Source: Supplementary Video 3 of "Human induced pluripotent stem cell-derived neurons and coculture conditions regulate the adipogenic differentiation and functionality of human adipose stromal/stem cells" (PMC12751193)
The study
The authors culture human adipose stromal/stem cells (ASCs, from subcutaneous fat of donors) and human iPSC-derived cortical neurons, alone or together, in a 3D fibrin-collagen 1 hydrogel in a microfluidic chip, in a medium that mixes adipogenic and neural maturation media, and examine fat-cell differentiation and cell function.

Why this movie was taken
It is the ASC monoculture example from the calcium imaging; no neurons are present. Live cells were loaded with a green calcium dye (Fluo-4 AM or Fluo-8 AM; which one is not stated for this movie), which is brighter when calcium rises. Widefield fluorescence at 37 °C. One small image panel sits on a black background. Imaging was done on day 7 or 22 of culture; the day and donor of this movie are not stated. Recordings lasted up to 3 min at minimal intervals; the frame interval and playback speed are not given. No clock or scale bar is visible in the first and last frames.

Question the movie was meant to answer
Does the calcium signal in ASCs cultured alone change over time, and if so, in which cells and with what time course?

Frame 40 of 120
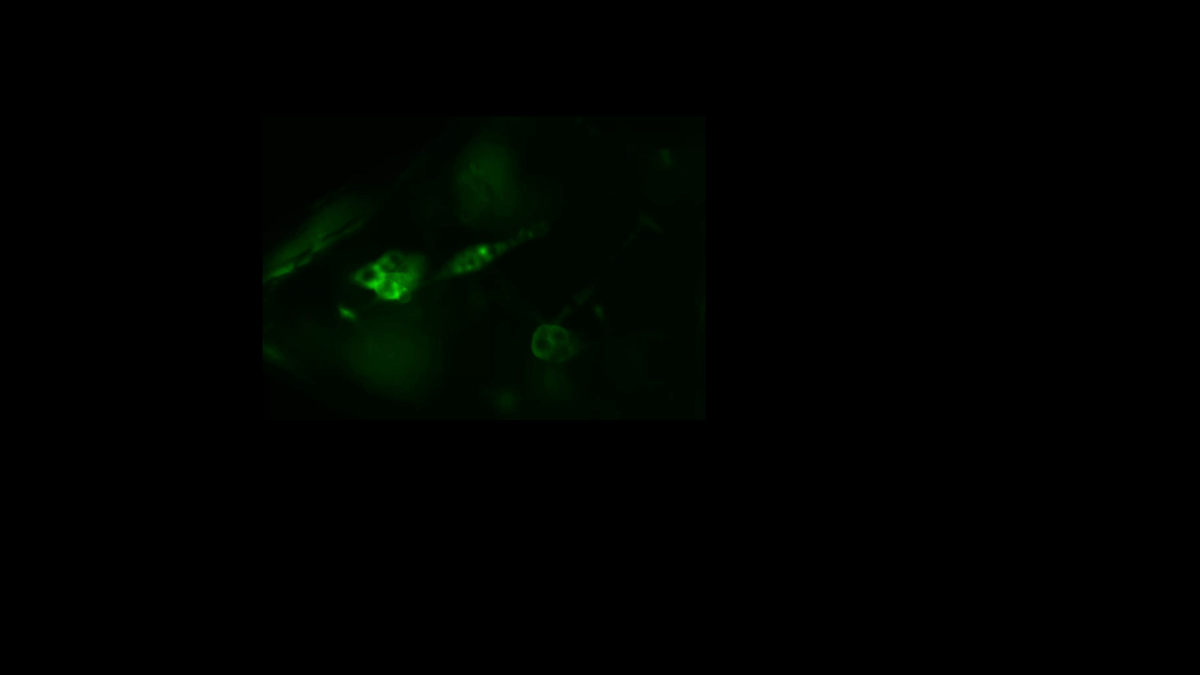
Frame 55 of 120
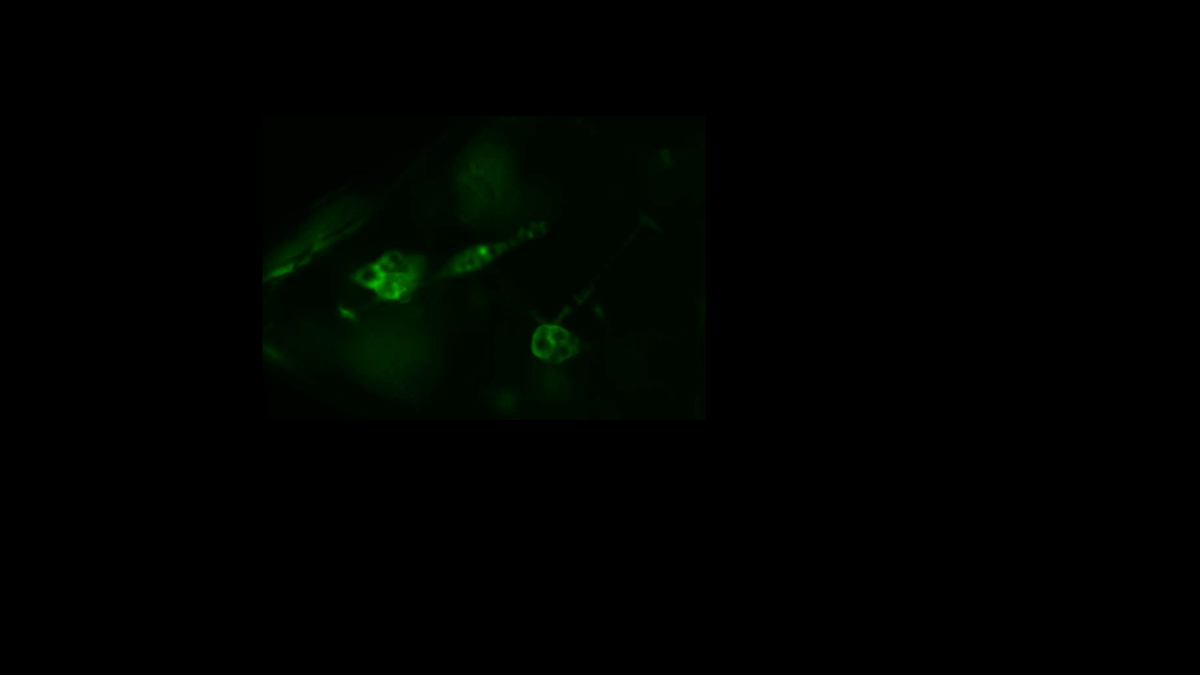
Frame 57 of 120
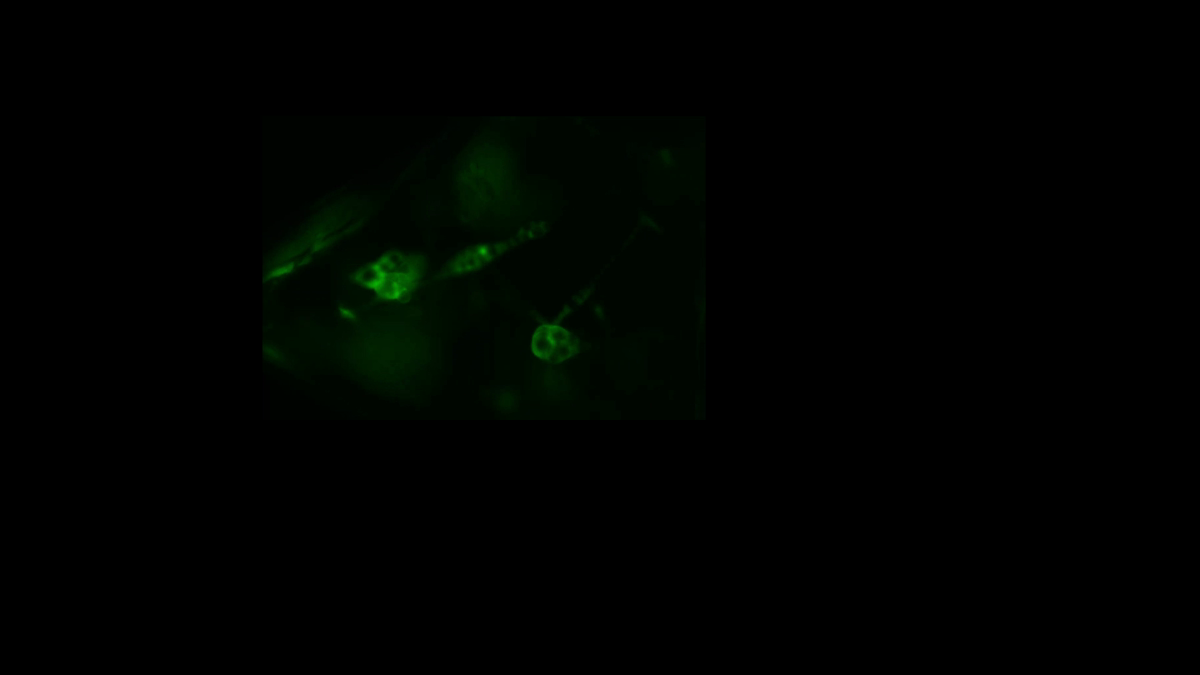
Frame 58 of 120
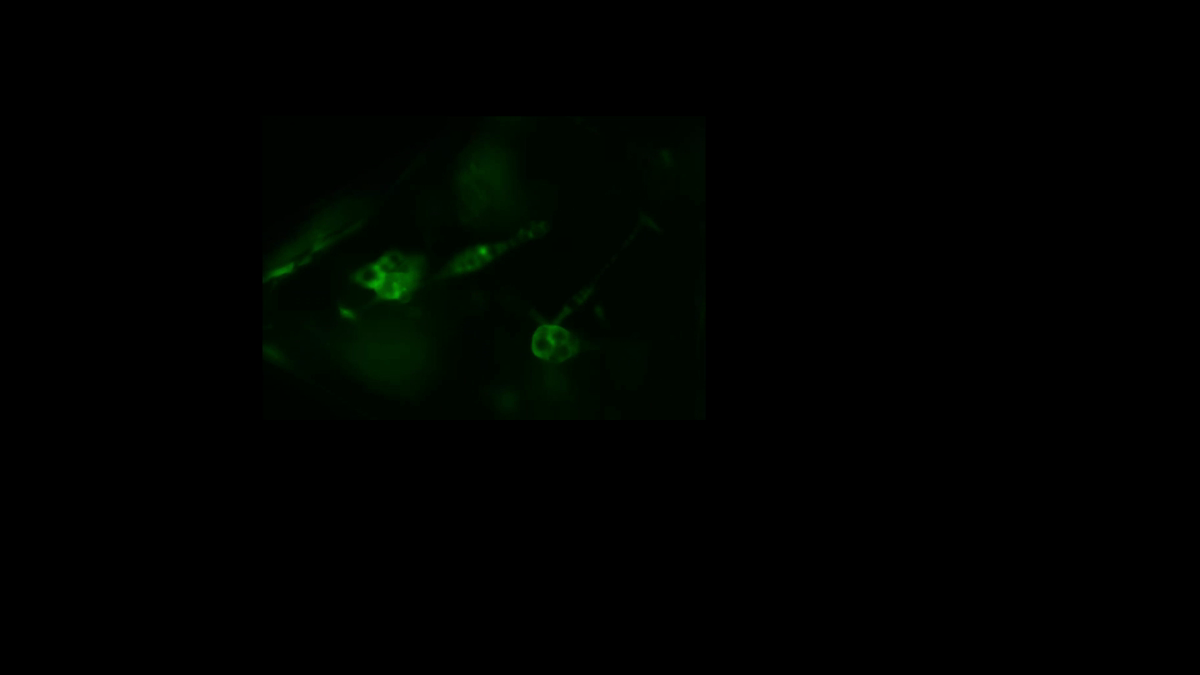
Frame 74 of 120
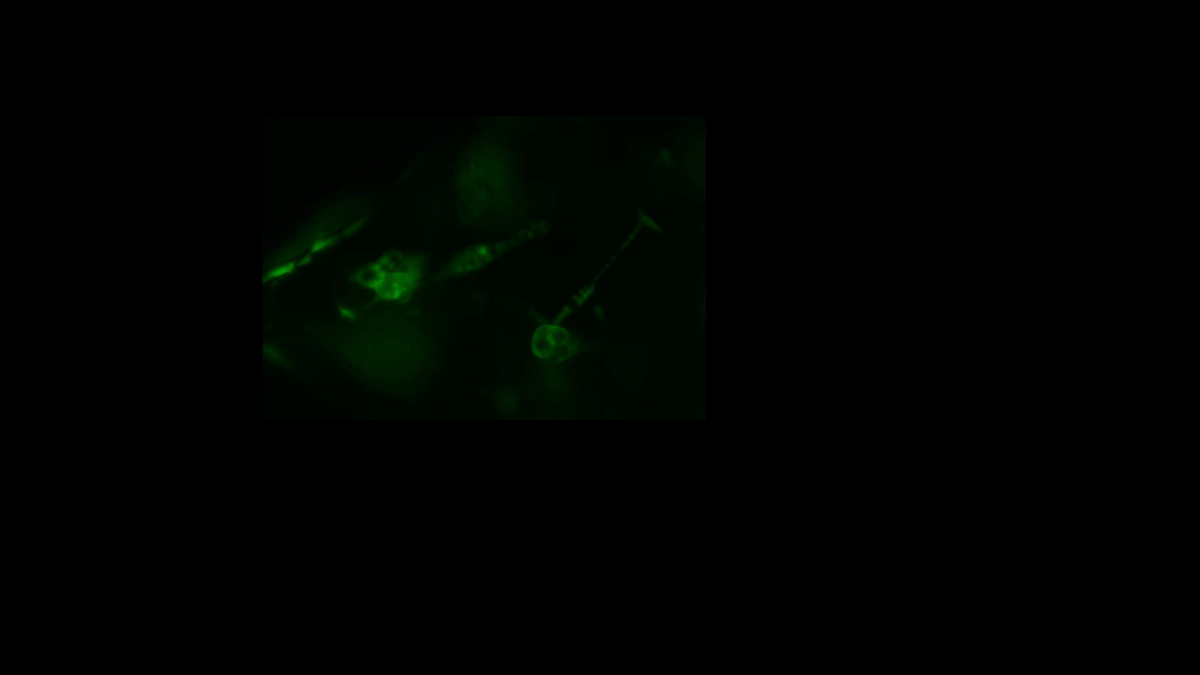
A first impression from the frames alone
A slow calcium front travels from a probably lipid-laden cell body out to a distant T-shaped end. Frames: the body's dye signal rises first (peak near 58), then the thick beads (near 72-73), the thread, and last the T-shaped end (near 86). The distance is several body diameters. The body is already falling while the far end still rises, and the small neighbour stays flat, so lamp or focus drift is a poor explanation. Known: free diffusion of buffered calcium over such a length is slow and strongly attenuated, whereas regenerative ER release or cell-to-cell coupling can carry a rise. Inference: the far end may belong to a second cell lying across the thread, which would make this signal transfer between stromal cells. If it is one cell, a differentiating fat cell is sending a signal along a long process. The background does not anticipate a directed, long-range signal in the neuron-free control.

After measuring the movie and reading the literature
Slow calcium front along one fat-cell-like arm
In one neuron-free culture, a calcium rise in one probable young fat cell starts in the body and sweeps out along a thin arm, roughly three body widths long, to a T-shaped tip; what carries it was not tested.

What could not be tested comes first: no drug, cut, membrane label, clock or scale is available, so mechanism, cell boundary and true speed are open, and the complete event is one cell in one movie.

What is seen is clear. In the vacuolated cell the half-rise moves from frame 44 in the body to 60 in the beads, about 65 in the thread and 70-73 in the T; peaks follow at 56, 74, 78 and 82-91. The mean speed is about 7 px per frame. The file is heavily compressed, but keyframes alone give the same main order: at 58 the body is at its maximum and the T at 19%; at 77 the body has halved and the T is at its maximum. Nothing moves or changes focus, and the small neighbour only declines.

Does the rise fade? From beads to T hardly (ratio about 0.93). From body to T it depends on how out-of-focus haze is removed: equal, or about half. Passive spread driven by the beads reproduces the delays and peaks well and misses only the amplitude, 0.64 predicted. So renewal by local release or entry is my preferred inference, about 0.5, with a diffusing messenger that triggers release a close rival.

Transfer to a second cell is less likely. The front enters the T without a step, while two abutting profiles elsewhere differ by about 11 frames; a fast junction remains possible.

Does it recur? Of 5 elongated profiles, 2 show delay in both half-rise and peak, 1 in half-rise only, and 2 short ones show none. This is too few to call it a habit of these cells. Video 2 has only neurons.

The paper used hand-drawn soma circles and plots slow rises of single cells; I found nothing on spread along processes. Droplet chains in Fig. 3 make the fat-cell identity likely. Slow spontaneous ASC calcium activity is known (PMC8533133), and waves in thin processes are known in principle (PMC6045568). What is left as new is the spatial course in one probable differentiating human ASC. It is a real, unreported, modest finding that needs raw data and more cells.

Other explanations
1. A fast-diffusing messenger such as IP3 spreads from the body and each place releases calcium in turn: about 0.25. For: diffusion timing fits well. Against: nothing decisive; not separable from the best explanation here.
2. The T is a second cell reached through a junction: about 0.12. For: cross-bar shape on a thin link. Against: no delay step and no visible body; a fast gap junction is not excluded.
3. Passive calcium diffusion alone: about 0.05. For: timing. Against: amplitude, and D implausibly high on the inferred scale.
4. Extracellular signal or independent local latencies: about 0.06. For: cells light up in sequence across the field (spindle 35, body 44, left-edge 59 and 69). Against: flat small neighbour beside the process.
5. Codec lag, focus, bleaching: about 0.02; checks argue against.

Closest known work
Nearest opened: PMC8533133 (passages), spontaneous slow calcium oscillations in ASCs during differentiation, with an ATP loop and IP3-dependent release cited. Same: cell type, slow spontaneous rises. Different: region signals, no front along a process in the passages read.
PMC5397732 (opened, passages): mesenchymal stem cell oscillations, whole-cell intensity every 10 s.
PMC13204437 (opened, passages): norepinephrine calcium responses among gap-junction-coupled adipocytes; between cells, stimulated.
PMC6045568 (opened, passages): model of calcium waves in thin dendrites sustained by store release; same physics, neurons.
PMC11696257 (abstract only): hormone-driven waves in Drosophila fat.
Left as new: only the spatial course, body to far tip, in one probable differentiating human ASC in 3D. None of ten searches showed this; paywalled work was out of reach.

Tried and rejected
Rejected: codec lag (keyframe-only reading); drift and focus; entry from the spindle through the left branch, because the branch rises after the body.
Dropped from my first report: that the signal does not fade from body to T (haze-dependent); that diffusion cannot fit (from the beads it fits timing); that outward spread is a regular habit (2 of 5).
Failed scripts: a check (missing module), a check (stopped after its main results); redone in checks.

